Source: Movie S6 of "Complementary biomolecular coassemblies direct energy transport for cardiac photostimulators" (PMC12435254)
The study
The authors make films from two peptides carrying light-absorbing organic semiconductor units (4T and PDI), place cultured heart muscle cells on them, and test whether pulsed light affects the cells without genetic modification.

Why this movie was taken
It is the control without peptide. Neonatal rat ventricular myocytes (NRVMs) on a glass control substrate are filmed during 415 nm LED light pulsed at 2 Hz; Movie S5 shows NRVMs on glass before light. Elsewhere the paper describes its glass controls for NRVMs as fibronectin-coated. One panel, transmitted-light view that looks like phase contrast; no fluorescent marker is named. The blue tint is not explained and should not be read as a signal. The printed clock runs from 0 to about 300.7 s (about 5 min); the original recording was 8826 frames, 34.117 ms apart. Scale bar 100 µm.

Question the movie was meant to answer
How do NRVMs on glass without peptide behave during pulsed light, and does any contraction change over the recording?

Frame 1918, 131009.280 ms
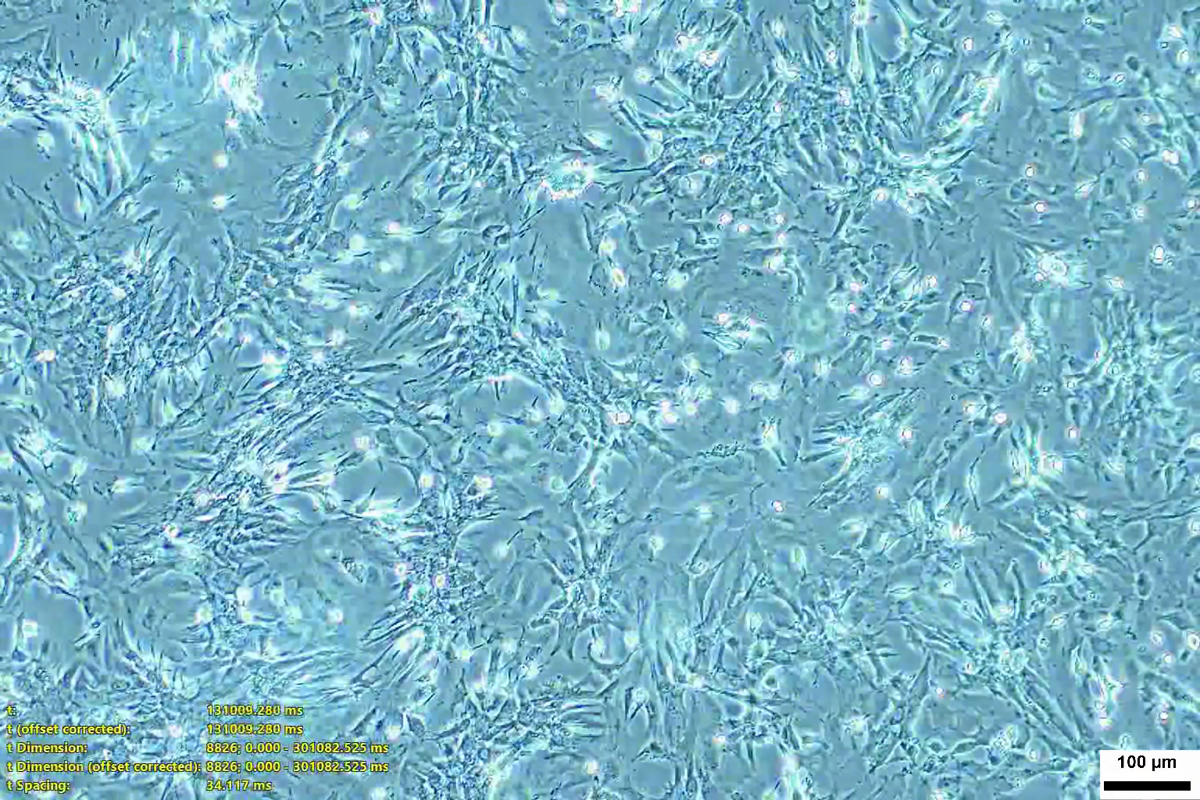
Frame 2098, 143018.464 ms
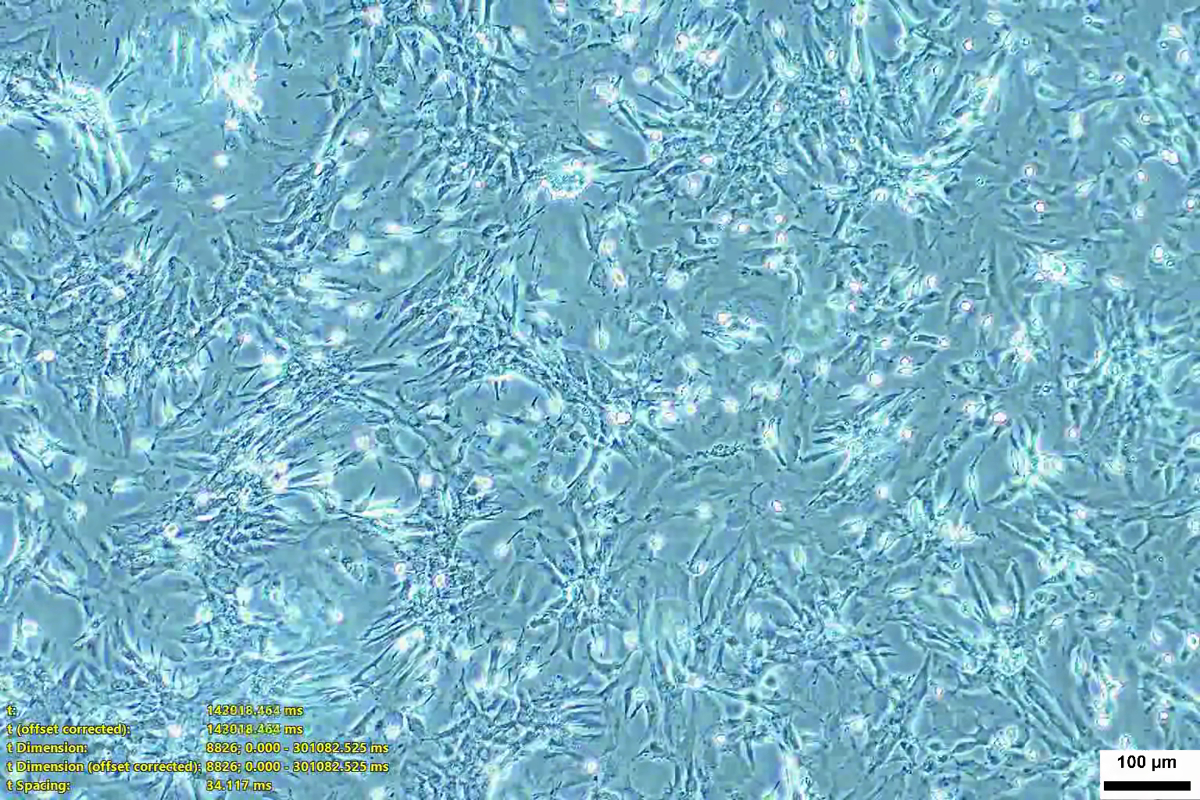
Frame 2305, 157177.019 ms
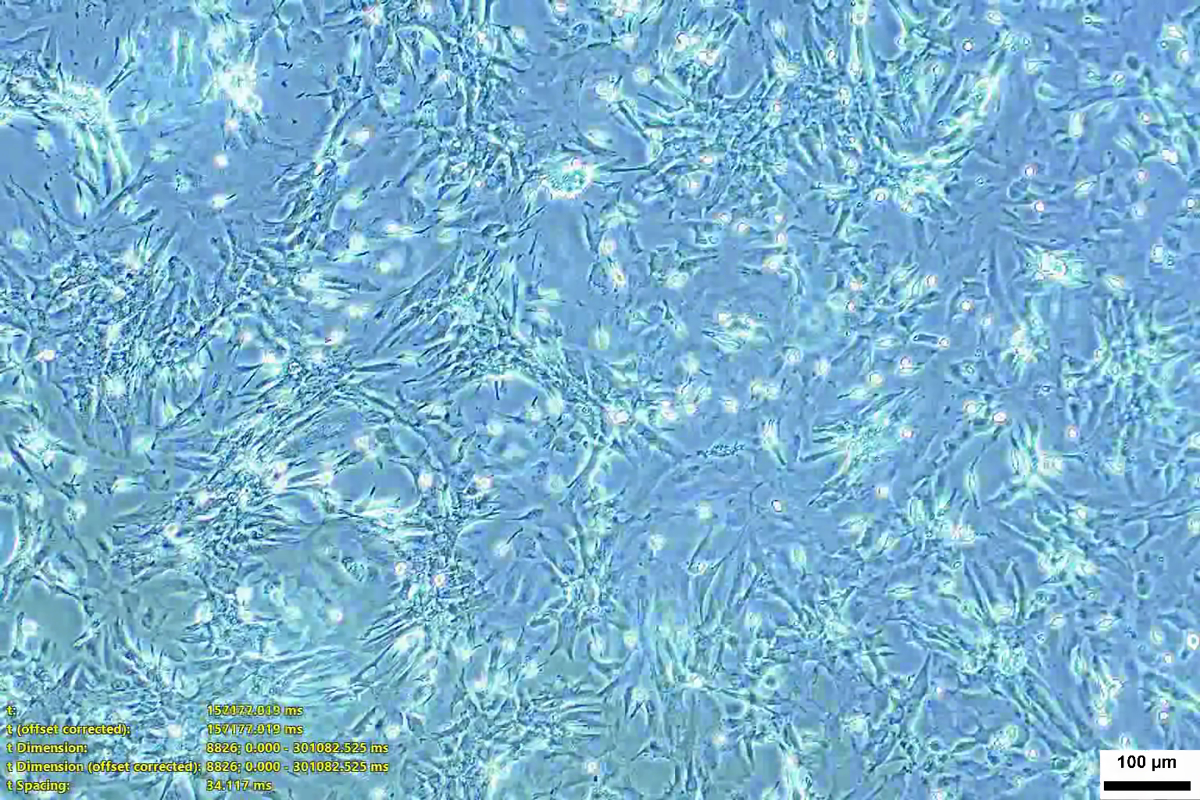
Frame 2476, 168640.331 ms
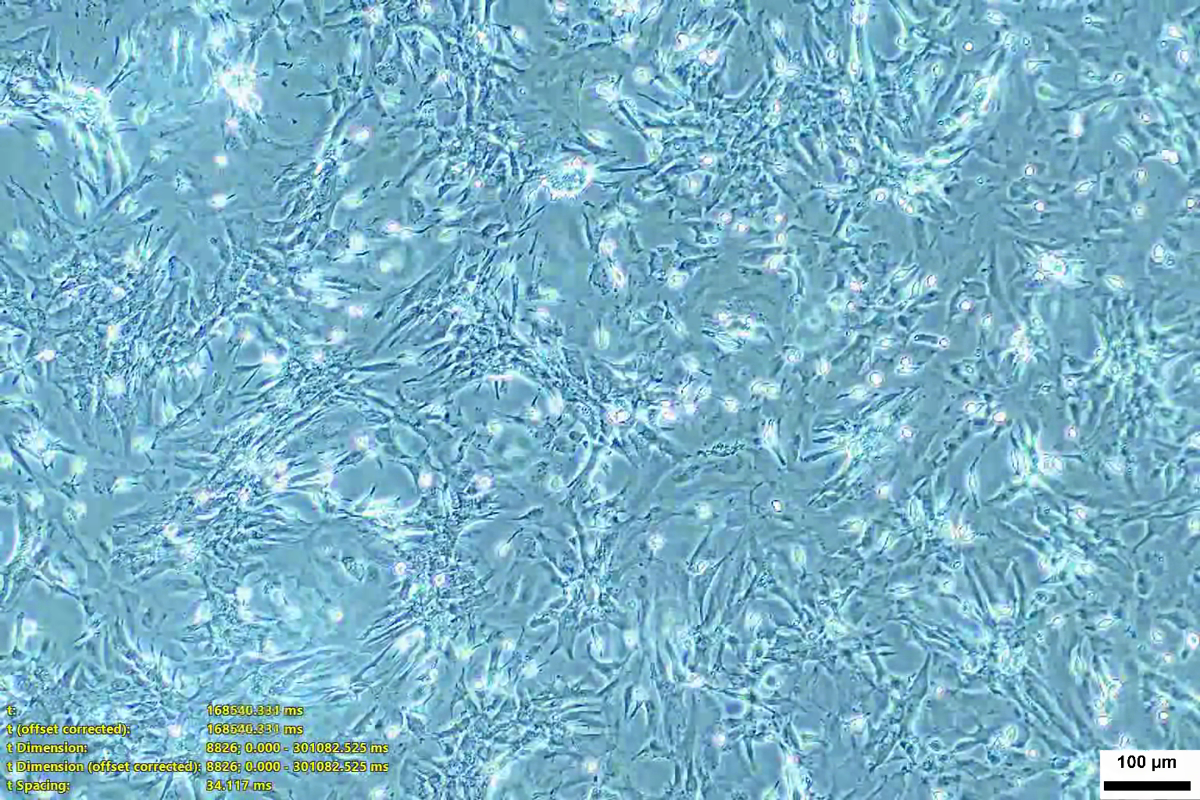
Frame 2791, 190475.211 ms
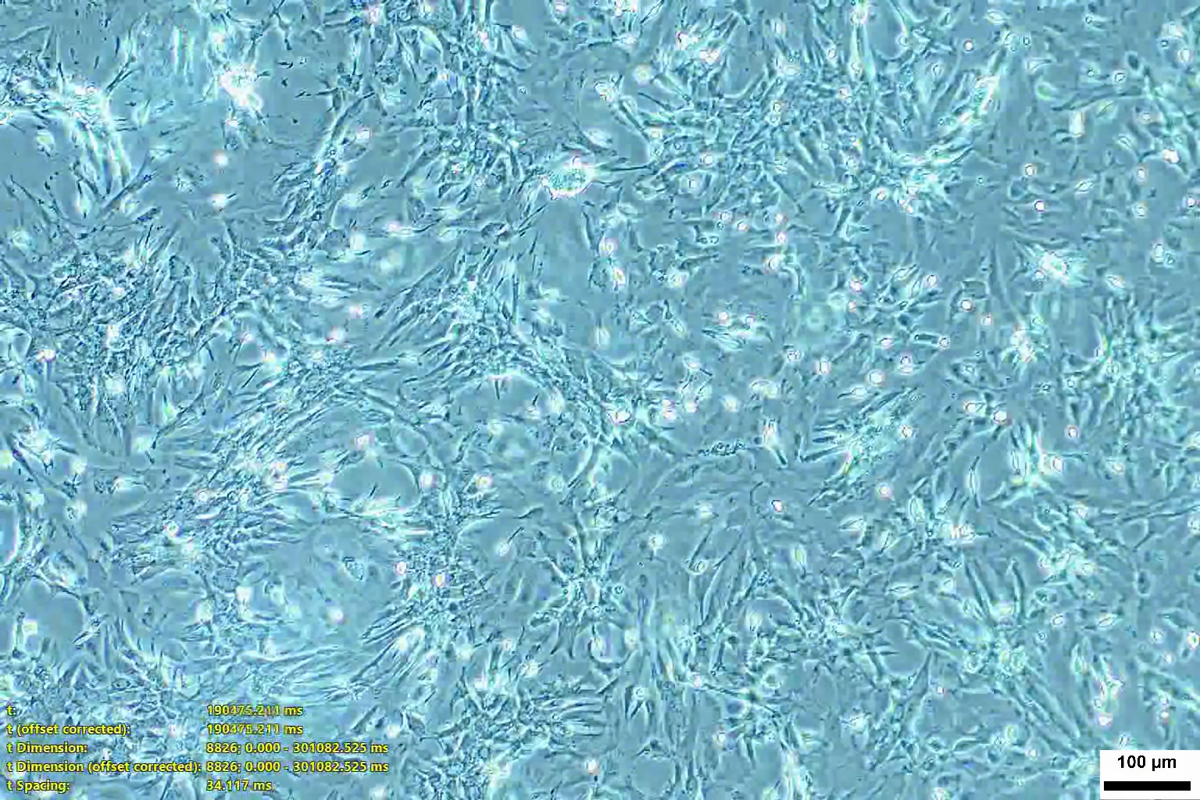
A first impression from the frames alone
The faster epoch of the border foci on bare glass falls at almost the same clock times as the spread and fade reported on peptide. The notes place frequent border-focus beating here at about 120-260 s. They place the spread and fading of contraction on peptide (Movie S2) at about 120 s and after about 254 s. The extent differs greatly and Movie S5 shows irregular runs without light, so this may be coincidence. If the match is real, part of the time course could come from something shared by both recordings and independent of peptide, such as the light protocol, slow warming, or time away from the incubator. It would then be amplified, or simply better conducted, on peptide. Seen: the control epoch. From the notes: the S2 times. Inference: a shared cause.

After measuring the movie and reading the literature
Matching fast beating spells may be coincidence
Heart cells in one patch on bare glass under pulsed light beat faster from about 2 minutes to about 4.5 minutes, close to when cells on a light-absorbing film beat strongly, but the same glass field also speeds up in the dark at other times, so the match is not good evidence of a shared trigger.

What cannot be tested comes first: there is one recording per condition, no sham or shifted light, no temperature log, and about one frame in 16. A shared cause can be neither proved nor excluded.

The fast spell on glass under light is real in 3 of 6 measured territories, all along the bottom edge. They beat 0.22-0.29 times per second from about 100-120 s to 276-296 s and about 0.05 outside it. They are not two foci: 41 of 45 beats in one coincide with the other, against 0.37 for shifted times. A small neighbouring focus was fast from the start; whether it is coupled is unresolved.

On peptide (Movie S2) weak field-wide beating appears at about 95 s, half-rise is 126 s, and the fast rhythm breaks off at about 250 s. Light starts within about 6 s of the same clock time in both. So the onsets agree. The end agrees less well: after 249 s S2 becomes slow waves of similar size and pattern, as beats near the sampling rate would look, and amplitude halves only at about 283 s.

The shared-light reading meets three counter-results. In the dark (Movie S5) 6 of 6 territories of the same field have a fast epoch, starting at about 56, 160 or 228 s. One of the two five-minute peptide movies with light, S4, bursts from the beginning and lacks the course. A random epoch would match both ends this loosely about 8% of the time, before choosing among territories.

Some measurements go the other way. In the patches concerned, dark bouts are faster but last only 12-28 s, and most of their beats are shared with the main net. Under light the epoch lasts 140-196 s, is mostly local, and total beats about double (55 vs 24, 49 vs 19, 45 vs 23). Two other networks beat less in light (17 vs 24, 6 vs 26). The only long dark epoch, 136 s, is in the small focus. An effect of light, or simply of being filmed second, on this one patch therefore remains possible.

A weaker pattern is that all 5 long movies are more active later than at the start, two only slightly. Settling or warming could do this, but onsets are scattered.

The paper states no sustained response on glass and plots glass calcium only before, at 0 and at 5 min, so this spell is not shown. Irregular runs and pauses without stimulation are known in ventricular cultures (PMC9541716; PMC4452796). Seen: the epochs and their times. Inferred: intermittent local pacemaking, with the clock match most likely a coincidence.

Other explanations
1) Light protocol shared by glass and peptide, about 8%. For: aligned LED onset; A/A2/B count doubles in light. Against: dark epochs in 6 of 6 territories; 2 of 6 territories less active in light; S4 lacks the course; no spectral peak of motion at the LED alias in S6, and the S2 peak is at 0.57 Hz. S6 follows S5 in the before/during design, so light and order are confounded.
2) Light-independent rise with time in the recording (settling, warming), about 15%. For: more activity later than in the first 50-100 s in 5 of 5 long movies, weakly in S6 and S4 (fraction of active samples, first 50 s to highest: S2 0 to 0.29, S3 0.03 to 0.18, S4 0.09 to 0.19, S5 0.03 to 0.13, S6 0.03 to 0.08). Against: scattered onsets (about 41, 56, 95, 100-120, 160, 228 s); F in S6 and bursts in S4 start at once; S5's top net is fast early; S2, S5 and S6 fall again. No temperature log.
3) Focus, drift or LED flash. S2 sharpness falls 0.23 to 0.17 then recovers in step with motion, and the stage jumps at 92 s just before the first beats, so handling or refocusing in S2 may matter. Rhythmic reversals are still real motion. S6 sharpness stays 0.118-0.130 in 30 s means: not the cause there.
4) The slowing of S2 at 249-275 s is aliasing: about 50%, cannot be tested at this frame rate.
5) Focus F drives A/B: not resolved. 0.43 of F beats coincide with A against 0.25 (max 0.32) for local shifts, but the coarser reverse test showed none (0.46-0.67 against 0.74-0.78), and neighbours may simply pull on each other.

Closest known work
PMC9541716 (opened by passages), nearest: murine ventricular cultures show irregular inter-beat intervals over 15 min, with runs of short intervals, long pauses and abrupt changes in site of origin. Same: spontaneous fast runs and pauses without stimulation. Differs: mouse, stretchable electrodes, no light.
PMC4452796 (opened by passages): neonatal rat cardiomyocyte monolayers on glass and PDMS; variable rates, several activation sites, pauses between bursts of faster beats (on PDMS). Differs: 30 s acquisitions, no 415 nm light.
PMC12435254 (source, opened): same movies, no time course on glass.
PMC13614055 (opened by passages): same group's later peptide work; no significant well temperature change with stimulation; different material.
PMC5684290 and PMC11647761: abstract openings only.
Left as new: only the time course of these two glass recordings.

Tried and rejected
Two independent border foci: rejected (41 of 45 B beats with A). Flash contamination: no LED-alias peak in S6 motion. My first conclusion that focus F is unrelated to A/B was withdrawn after a check. My first statement that the dark epochs are equivalent was narrowed: in A/A2/B they are faster but much shorter and shared with the main net. First displacement run returned nothing and was rerun. Limits: about 1 in 16 original frames, so true rates are ambiguous and brief twitches can be missed.

